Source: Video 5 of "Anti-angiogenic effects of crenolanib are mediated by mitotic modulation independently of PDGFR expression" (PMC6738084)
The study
The authors test what crenolanib, a tyrosine kinase inhibitor designed against PDGF receptors, does to endothelial cells, tumour cells and fibroblasts in culture, and to tumours and vessels on the chicken chorioallantoic membrane.

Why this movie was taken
It belongs to a set of live confocal movies of human umbilical vein endothelial cells (HUVEC) and human brain pericytes, alone or mixed, in 3D Matrigel, with or without 5 µM crenolanib. From the file order and the text this is the mixed culture in vehicle only (0.024% DMSO); no label in the frames confirms it. Each cell type carries a different CellTracker dye. The results text and figure legend say HUVEC green and pericytes red; the methods imply the opposite and the video legend calls both green, so the colour assignment is not certain. Single panel, imaged for about 10 h. The legend says one frame per hour, which does not fit the file's 96 frames, so the interval is unsure. No scale bar or clock.

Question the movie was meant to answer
Without drug, how do the two cell types move and arrange themselves relative to each other over the recording?

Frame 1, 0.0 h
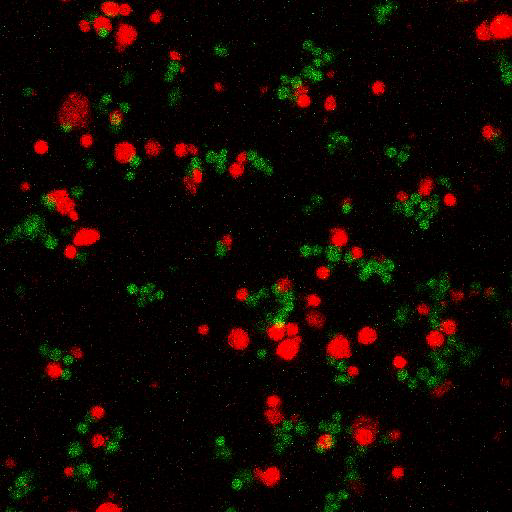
In this co-culture, two vascular cell types must build a network from a suspension. HUVEC normally grip the laminin-rich Matrigel through integrins, pull on it, elongate and join into cords. In other 3D cultures endothelial cells release several signals, including PDGF-BB, PDGF-DD and endothelin-1, that draw pericytes to the tubes (PMC11219904). Crenolanib targets the PDGF receptors, so this culture, apparently vehicle only, should show what the cells do with that signal intact: who moves first, who follows, and whether they end up aligned.

At the start, nearly all the cells are still rounded, with no clear protrusions, cords or network, as expected soon after embedding, before adhesion and traction have reshaped them. The CellTracker dyes report identity, not activity. One population consists of small, fairly uniform cells in short chains and grape-like clusters: the HUVEC. The other, probably pericytes, is brighter and more variable in size, some of its largest bodies perhaps being clumps. The single-type movies of the set support this assignment: cells with the first dye build a network on their own, whereas cells with the second stay mostly round and barely move.

Many clusters already contain both types side by side, but one frame cannot separate recruitment from chance contact during mixing and settling. Blurred cells probably lie at other depths in the gel, so some apparent contacts may be overlaps.

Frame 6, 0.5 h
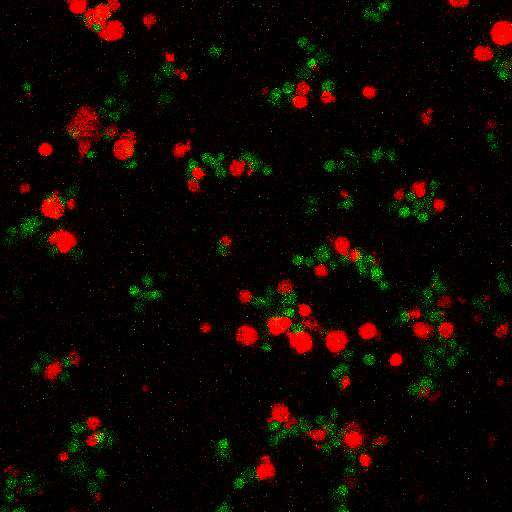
The culture has begun rearranging itself cell by cell, without yet building cords. Neighbours move in different directions, so bulk gel drift alone cannot explain it. Nearly all the cells remain rounded, so most are probably shifting by cortical contraction, tugging on contacts or short protrusions the dye does not resolve. One exception appears late: a small presumed pericyte, separate at first, touches the large pericyte mass near one edge by about 0.3 h and by 0.5 h starts to taper away from it.

The presumed pericytes change most: several adjacent bodies draw together into compact, rounder masses. Cadherin adhesion plus cortical tension could do this by minimising exposed surface; overlap in depth is the alternative, and fusion is not shown. Contacts are also reversible, since one large touching pair separates.

Among the presumed HUVEC, two neighbouring clusters now form a nearly continuous chain between pericytes. On the right, a small pericyte apparently leaves a HUVEC and travels about four cell widths in 20 minutes into open gel, while a HUVEC leaves a pericyte's side elsewhere. Such opposing moves fit local exploration and adhesion, and do not yet demonstrate PDGF-guided recruitment.

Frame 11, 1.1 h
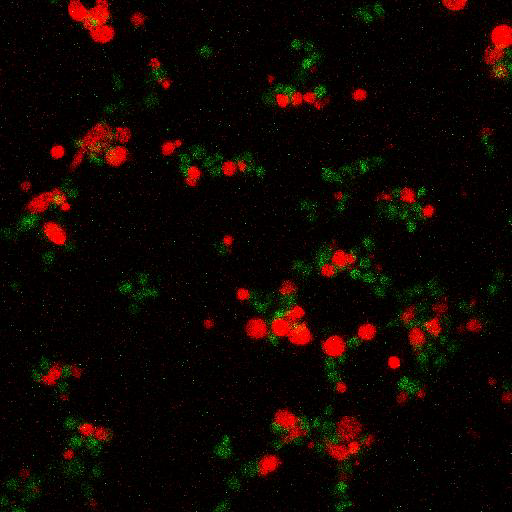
The cells are moving from rounded exploration to directed reaching, and one reach already links two clusters. The pericyte that joined the large mass near one edge stretches into a tapered process pointing at a neighbouring mixed cluster. A HUVEC of that cluster extends to meet it, and from about 0.8 h pericyte and HUVEC together span the gap. By the end the pericyte's part is shorter and HUVEC make up most of the link, which is thin but still nearly continuous. Actin-driven reaching by both cell types explains this better than a pericyte acting alone.

Elsewhere a lone HUVEC moves quickly to a large pericyte and settles between it and a second one, bridging two bodies that barely shift relative to each other. Here the endothelial cell comes to the pericytes, not the reverse expected from PDGF-BB recruitment, although one case proves little. HUVEC also close gaps in a separate row with no pericyte visible beside it, so early alignment may not need them.

Several other pericytes spread into a line beneath a HUVEC group, while others pack together within an arc-shaped cluster: association is increasing, but stable coverage is not yet shown.

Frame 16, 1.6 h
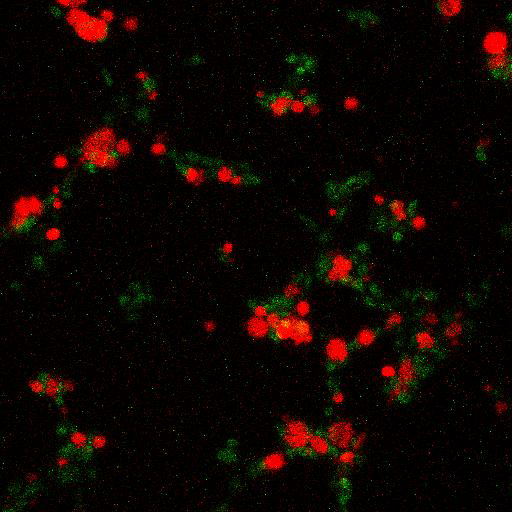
The presumed HUVEC are passing from touching spheres to joined, stretched tissue. In the mixed row across the upper middle, separate round cells become one narrow, nearly continuous strand with pericytes along one side. They probably spread against each other and the gel as junctions and traction strengthen. HUVEC groups with no visible pericyte also lose their distinct outlines. Their dye has dimmed by about a third since the start, which blurs outlines too, but in the HUVEC-only movie of this set cords form with no pericytes at all.

Presumed pericytes now also come to HUVEC. One stretches and travels beyond the shared field drift, mostly after 1.3 h, into an endothelial group that hardly moves; elsewhere a lone one closes its gap to a mixed cluster. This fits PDGF-BB attraction, but adhesion and gel pulled by contracting cells could guide them too.

The bridge between the large mass and its neighbour changes hands. Its pericyte shortens into the mass as the mass rounds up, while HUVEC signal spans nearly the whole gap from about 1.2 h and holds. A pericyte helped make the link; endothelium keeps it. The mass's neighbours coalesce, and pericytes bridge two lower clusters: pericyte-pericyte cohesion still competes with coverage.

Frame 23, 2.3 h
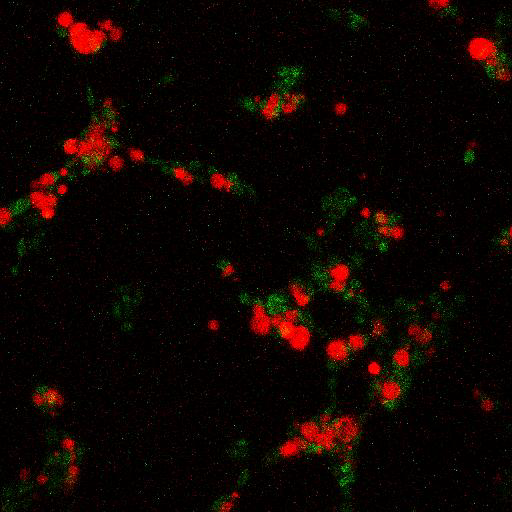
Traction now gathers separate groups into longer mixed cords. A small mixed cluster is drawn about its own length into the large presumed-pericyte mass at upper left, mostly by 2.1 h. Beside it, a HUVEC that has become a thin spindle pointing toward a second large pericyte mass farther out is drawn onto the same hub by 2.3 h. Pericytes from the cluster below close in along the HUVEC bridge, leaving a beaded line that continues, with small gaps, into the thinning endothelial strand. Stretched HUVEC and contractile pericytes probably share the pulling, through adhesions or gel tension.

At lower right, a presumed pericyte sends a thin process to the lower cluster by about 1.9 h; it then fades as the body rounds and moves nearer with its HUVEC neighbours. This suggests reach-and-pull, though detachment or movement out of focus could also dim it. Nearby, a small pericyte follows a thinning HUVEC link into the same cluster, consistent with endothelial guidance but also with passive towing.

Links also fail: two lower-left clusters separate as each reshapes. One elongated HUVEC-only group becomes compact while another, isolated one lengthens. HUVEC can thus elongate without pericyte contact, but do not always hold the shape.

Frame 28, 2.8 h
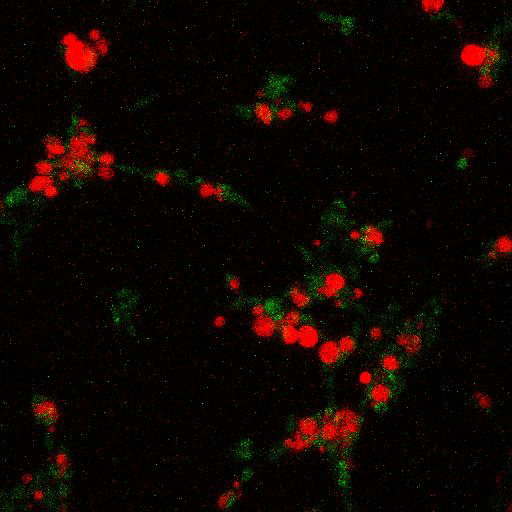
The cords are now tensioned: cells shorten into a hub while the strand attached to it stretches. At the upper-left mixed hub, the left-hand pericyte chain draws up against the hub, and the pericyte at its right edge is pulled fully in. Pericytes along the HUVEC strand shift hubward in order of closeness, while the far tip barely follows, so the strand lengthens by roughly a fifth without breaking. This gradient suggests pulling transmitted through cell junctions, with the tip anchored in gel; pericytes could be towed here rather than migrating toward PDGF-BB.

The second large presumed-pericyte mass, beyond the hub, comes slightly closer, by under a tenth, and HUVEC form a pointed process on the hub's side facing it. Between the hub and the upper-middle cluster, a lone spindle-shaped HUVEC travels hubward; it elongated without touching pericytes, though gel tension could orient it.

In the central network, two pericyte groups nearly close their gap beside a cell-free space, and the thin HUVEC link below persists. Late on, one pericyte instead separates from the upper-middle cluster toward a lone pericyte, so coverage remains unsettled.

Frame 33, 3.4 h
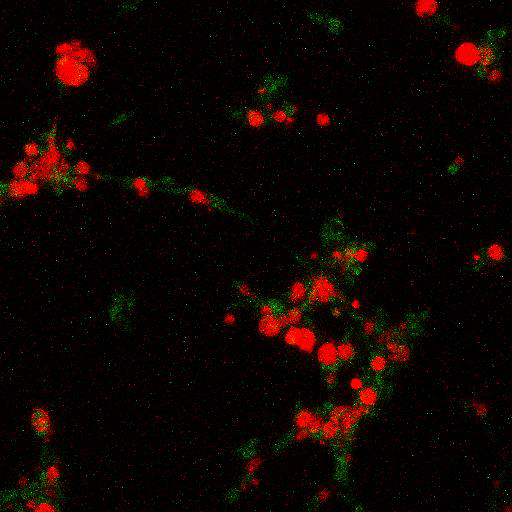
The network is drawing shut around its joins, while its cords bear tension. In the central network, cells on opposite sides move inward against the shared drift, and the lower cluster meets the right-hand arm, nearly enclosing a cell-free space. Shortening cells and gel traction could both do this.

From about 3.0 h, a small presumed pericyte leaves the lower cluster onto the thin HUVEC link and advances most of the way to the central group, while the HUVEC signal along the link hardly shifts. Towing by the link explains that poorly, so this is good evidence for a pericyte crawling along endothelium; no guidance by PDGF-BB is shown. Below, another steadily passes HUVEC toward the lower cluster.

The upper-left hub itself now shifts outward, probably pulled by the cord beyond it, stretching its strand by roughly another fifth without breaking. The spindle-shaped HUVEC keeps a constant distance from the hub without touching it, which fits towing through gel. The second large mass also moves with the hub, so their gap barely changes. HUVEC processes nevertheless point toward each other from hub and mass, and the hub raises a tapered pericyte process into the gap by 3.4 h.

The pericyte leaving the upper-middle cluster has returned, so that separation was temporary.

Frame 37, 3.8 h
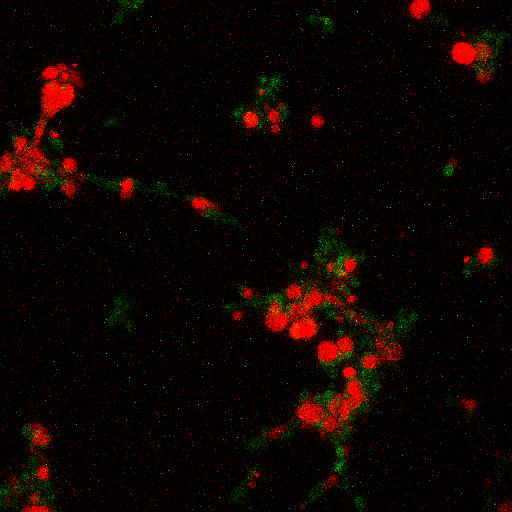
The reach between hub and pericyte mass becomes a bridge, and the two are then quickly pulled together. The pericyte process extends as a faint thread by 3.5 h, crosses the gap between the facing HUVEC tips by 3.6 h, and thickens as the presumed-pericyte mass turns pear-shaped. Their separation, almost unchanged before 3.3 h, shrinks by about a quarter, and the closing speeds up severalfold once the thread is visible. The mass supplies most of the movement. This timing fits contractile pericytes pulling through the new bridge better than gel tension that was already coupling them. HUVEC projecting from both sides beforehand make endothelial guidance plausible.

On the hub's strand, the inner pericyte travels with the hub, while the outer one elongates and advances tipward, opposite to both hub and tip. Simple towing explains this poorly, making it another good case for crawling along endothelium. Below the central network, another pericyte stretches along a HUVEC link into the lower cluster, and the one crossing the thin link joins the central group by about 3.6 h.

The central groups keep drawing inward, and a thin, pericyte-dyed line now joins them to the right-hand arm.

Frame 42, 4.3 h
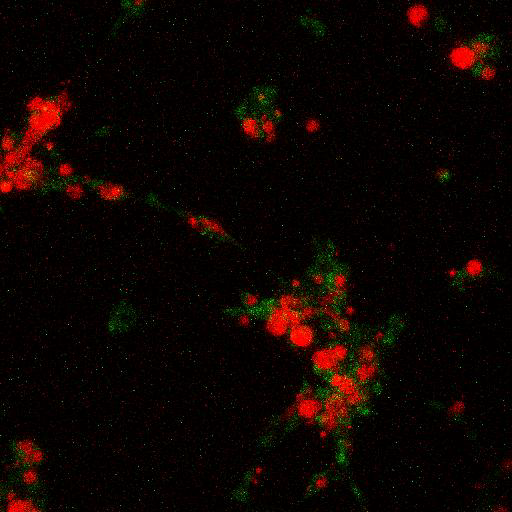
The two linked pericyte groups are becoming one mass while the central network contracts around its joins. The bridge to the hub broadens from a thin neck into a trunk as the presumed-pericyte mass comes about a quarter closer. Most of that happens before 4.0 h; the approach then slows as mass and hub pack together. Thickening during shortening fits contractile pericytes packing into the connection.

On the hub's strand, a faint pericyte-dyed process links the hub's edge to the inner pericyte by about 4.0 h. That cell then turns lengthwise and sits closer to the hub, another probable reach-and-pull. The outer pericyte stretches along the HUVEC but stays a constant distance from the tip, so tension may explain it and that case for crawling weakens. The HUVEC between the two thins as they separate.

Centrally, the right-hand arm swings inward and the lower cluster rises, largely filling the cell-free space. A pericyte on the lower-left HUVEC link enters the cluster while faint HUVEC remains behind, which favours migration along endothelium over pure towing. An isolated HUVEC group stays compact.

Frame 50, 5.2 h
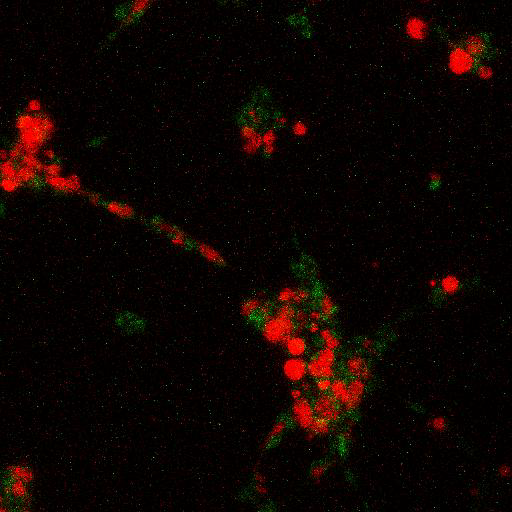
The strand now carries pericytes along most of its length, while the central network pulls its surroundings inward. On the strand, two adjoining presumed-pericyte bodies at the outer end spread apart from about 4.6 h, filling the formerly sparse HUVEC stretch. The inner pericyte also shifts tipward while those beside the hub join it. Straightening suggests tension; the changing spacing suggests pericytes also crawl along endothelium, though uneven stretching could contribute. The large pericyte mass continues sinking into the hub.

Isolated cells on both sides of the central network move toward it, supporting long-range gel traction. On its right, a thin HUVEC process extends toward an approaching pericyte–HUVEC pair, perhaps a new link. A pericyte stretches outward along the lower-left HUVEC link, so the earlier entry into the cluster was not settled one-way recruitment.

Between 4.8 and 5.1 h, one elongated pericyte body at the network's edge gives way to two unequal spheres, probably adherent cells separating; division is not shown.

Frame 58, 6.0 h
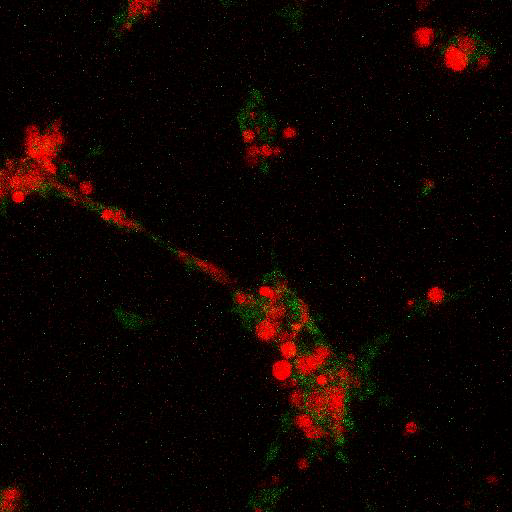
The two largest structures are joining: the hub's strand reaches the central network. By 5.7 h their gap is nearly closed, with faint pericyte-dyed signal between them. The tip now advances as the network's near side moves to meet it, probably through gel tension plus active reaching. The network also narrows and draws in its HUVEC protrusion, consistent with contraction along this axis.

On the strand, the two outer presumed pericytes, which had spread apart, close up by 5.5 h and form one elongated profile near the tip, leaving mainly HUVEC behind. Coverage is therefore still shifting, and my "along most of its length" was temporary.

Below the network, a pericyte moves outward along the HUVEC link while HUVEC remains, favouring crawling over towing, and away from the largest mass. On the right, the network's HUVEC process meets the HUVEC of the approaching pair: a thin, nearly unbroken line spans the earlier gap by about 5.4 h and persists. Endothelium makes this join, with no pericyte signal across most of it. The isolated HUVEC group becomes tapered again without visible pericyte contact.

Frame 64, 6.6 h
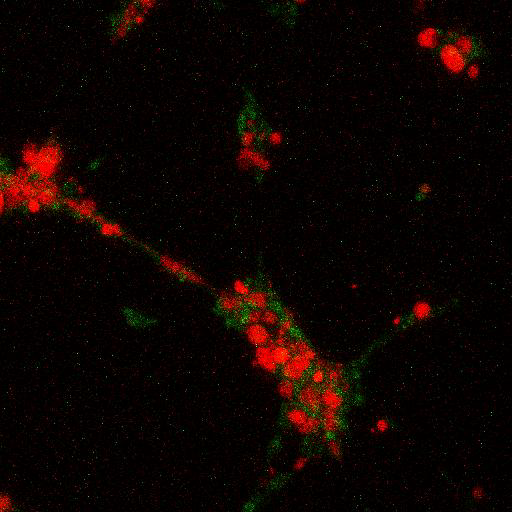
The network tightens its branch on the right: the thin HUVEC cord to the approaching pair stays nearly continuous and straightens as the pair comes closer, so it is probably now under tension. Its pericytes ride on the HUVEC, but endothelium spans most of the gap. Below, a lone pericyte approaches the network faster than the network itself shifts.

The hub's strand, which had stopped lengthening at about 4.3 h and then held its length, now shortens by roughly a tenth as hub and network converge, consistent with contraction overcoming resistance at both ends. Along it, one of the inner pericytes appears to separate and travel tipward, meeting the outer one by about 6.5 h. Shortening alone explains this poorly, so crawling along endothelium regains support.

Within the network, a protruding pericyte packs against its neighbours. Beneath it, another stretches into a thin process around 6.4 h, then shortens, while the HUVEC link narrows: coverage remains mobile.

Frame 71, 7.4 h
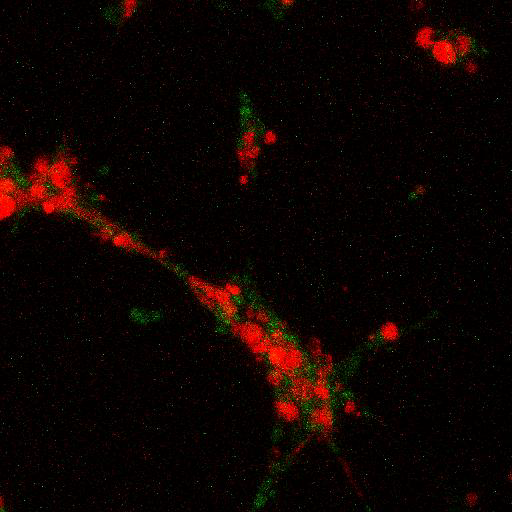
The cords shorten again and draw their attachments inward, while pericytes stretch across the joins. The hub and central network converge: cells marking the strand's two ends come about a seventh closer. The outer presumed pericyte moves networkward against the network's own advance and, from about 7.3 h, forms one profile with pericytes stretching out at its edge, leaving a short HUVEC-rich gap. Hub-side pericytes also form a more continuous line, so contraction plus crawling or spreading probably closes the coverage.

The right-hand HUVEC link shortens by roughly a fifth and thickens at its base as it brings in its pericyte. The lone pericyte below reaches the network's edge by 7.4 h, near a HUVEC protrusion; PDGF-BB attraction or gel traction could explain this.

Below, one pericyte changes from a compact body into a thin process extending outward, opposite to the network's retreat. Active, actin-driven spreading fits better than towing. Another stretches along the HUVEC link. The separate upper-middle group narrows into a spindle, showing that elongation does not require joining the network.

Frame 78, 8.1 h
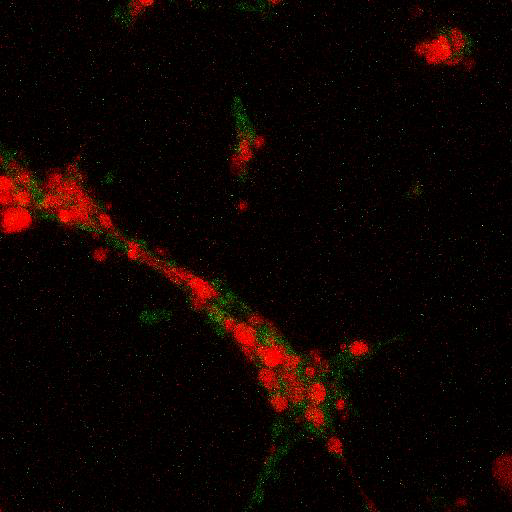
The contracting strand gains pericyte cover at one end and loses it at the other. Presumed pericytes fill the HUVEC-rich gap beside the central network by about 7.6 h and then thicken into one elongated profile. Near the hub, the continuous pericyte line I described at 7.4 h thins, exposing HUVEC, and one pericyte leaves the strand's side and stays apart. Hub and network come about a tenth closer or slightly more, but this opposing redistribution also suggests active pericyte movement, with adhesion still reversible.

The right-hand link shortens by roughly a third. Its pericyte and the HUVEC process beyond it come in together, which fits pulling by the network better than crawling.

Below, the stretched pericyte leaves the network: detached and elongated, it travels outward in a straight line and is out of view by about 7.8 h, while the network's edge stays behind. That is migration away from the largest HUVEC mass. A second pericyte body emerges from the same edge around 7.7 h, rounds up, and sends a thin process along the same path. Another pericyte drifts away from the spindle-shaped upper-middle group, which stays tapered. Even without drug, then, contact with HUVEC does not guarantee retention.

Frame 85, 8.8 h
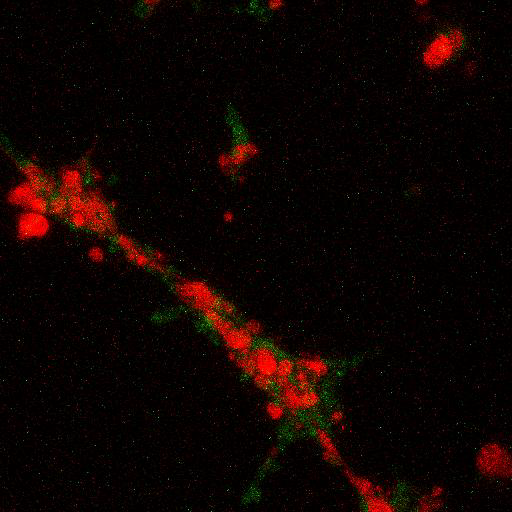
The central network gains two new links. Below, the second pericyte's process becomes a bridge: around 8.3–8.5 h its rounded body stretches along it as another mixed group, pericytes with HUVEC beside them, enters at its far end. The first pericyte had crawled out the same way, so this path probably led to that group. Contractile pericytes may pull through the bridge, but approach and contact coincide, so towing by gel or by cells outside view is equally possible.

Beside the strand, the isolated HUVEC group joins the cord. From about 8.3 h a thin HUVEC process spans the gap, and it is continuous and brightening by 8.6 h, with no pericyte visible along it. Endothelium makes this join by itself, although whether a true junction forms is not shown.

On the right, the network pulls its branch in: the pericyte merges with its edge, leaving a short HUVEC process. Hub and network come slightly closer, while HUVEC beyond the hub tapers into a thin strand, suggesting tension continues there. One hub-edge pericyte separates, moves farther networkward than the large mass, and lines up with the next by 8.8 h, which fits crawling plus compression. Beyond it, the pericyte line thins, exposing HUVEC again.

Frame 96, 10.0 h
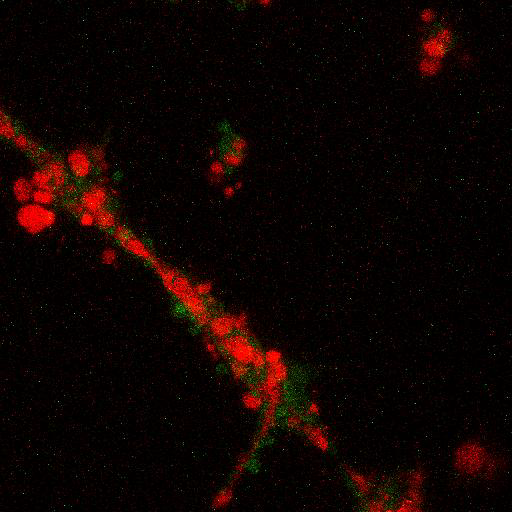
The pericytes complete the strand's cover as it contracts, while attachments elsewhere loosen. The hub and network come another tenth closer. A thin, pericyte-dyed thread spans the HUVEC gap at about 9.1–9.6 h, then thickens into a nearly continuous line. Compression probably helps, but the thread suggests active reaching. The HUVEC group that bridged to the cord is drawn in along its own process and lies flush against the cord by about 9.7 h, while the right-hand HUVEC process shortens. Both fit contraction by endothelium or the cord.

Below, a pericyte process grows along the HUVEC link from about 9.6 h while another body enters at its outer end, probably meeting along endothelium. The neighbouring bridge instead loses continuous pericyte signal by about 9.2 h, leaving at most a faint link, and the group at its far end comes no nearer.

The hub's pericytes resolve into separate round bodies, exposing HUVEC, so cohesion there is reversible. The lone pericyte returns toward the upper-middle group, whose HUVEC spindle shortens.

Without drug, then, both cell types built one shared cord, with pericytes repeatedly rearranging along HUVEC. PDGF-BB guidance fits but remains untested here.

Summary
Endothelial cells and pericytes turn a scattered suspension into a shared cord by adhering, reaching and pulling through each other and the gel. At 0 h nearly all cells are round, many already in mixed clusters. From 0.8 h a pericyte and a HUVEC reach toward each other and bridge two clusters, and HUVEC keep that bridge. By 1.6–2.3 h the HUVEC stretch into a thin strand carrying pericytes, attached to a growing pericyte-rich hub. The strand lengthens without breaking until about 4.3 h, as expected under tension, and then holds its length. A pericyte mass, whose distance to the hub hardly changes until 3.3 h, is rapidly pulled in once a thread joins them. A HUVEC branch links a neighbouring pair by 5.4 h, the strand reaches the central network around 5.7–6.0 h, and cord and branch then shorten. An isolated HUVEC group bridges to the cord at about 8.5 h and is drawn in. By 10 h one mixed cord crosses the field, nearly continuously lined by pericytes, with side branches still remodelling. In other Matrigel cultures, myosin-driven contraction is enough to remodel cells and gel into networks (PMC6834294); neither force nor PDGF signalling was measured here.

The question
The movie answers this partly. Without drug, both populations first cluster, then align in one network. Neither consistently leads: HUVEC move to pericytes (by 0.8 h), pericytes travel to HUVEC (1.6 h), and at 0.8 and 3.5 h both contribute to a bridge. Pericytes shift both ways along HUVEC and line the cord almost continuously by 10 h, yet coverage stays reversible, and one pericyte migrates out of the network at 7.4–7.8 h. The set's single-type movies suggest a division of labour: HUVEC alone form cords, while pericytes alone stay mostly round and, in one movie, move about a third as far as here. So pericyte alignment depends on endothelium, through guidance, towing or both. The remaining mixed movie, treated with crenolanib by file order, also forms mixed cords at first but ends as separate clumps; if the order is right, the drug affects cord persistence more than first contact. Each condition is one field, treatment is inferred, and one focal view cannot show whether pericytes wrap a tube.

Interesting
First, the strand lengthens until about 4.3 h, holds, then shortens after meeting the network. Joining may shift the force balance from opposing pulls to convergence. The length change is clear, its mechanism uncertain. Laser-cutting the strand and tracking gel beads before and after joining would test it.

Second, some pericytes move along HUVEC that stay in place, most clearly on the thin central link at 3.0–3.5 h, and others leave or return to clusters. Endothelium may serve as a two-way track rather than a one-way attractant. I am moderately confident that some movement is active. Tracking single cells against gel beads, with PDGFRβ or myosin inhibited, would separate crawling from towing.

Third, one isolated HUVEC group alternates between compact and elongated shapes with no visible pericyte contact, then reaches the cord at about 8.5 h and is absorbed. Endothelium may elongate alone but need an attachment to pull against before the shape lasts. Confidence is low, from one group and possible unseen neighbours. Deep 3D imaging of HUVEC-only and mixed cultures at matched density would test this.

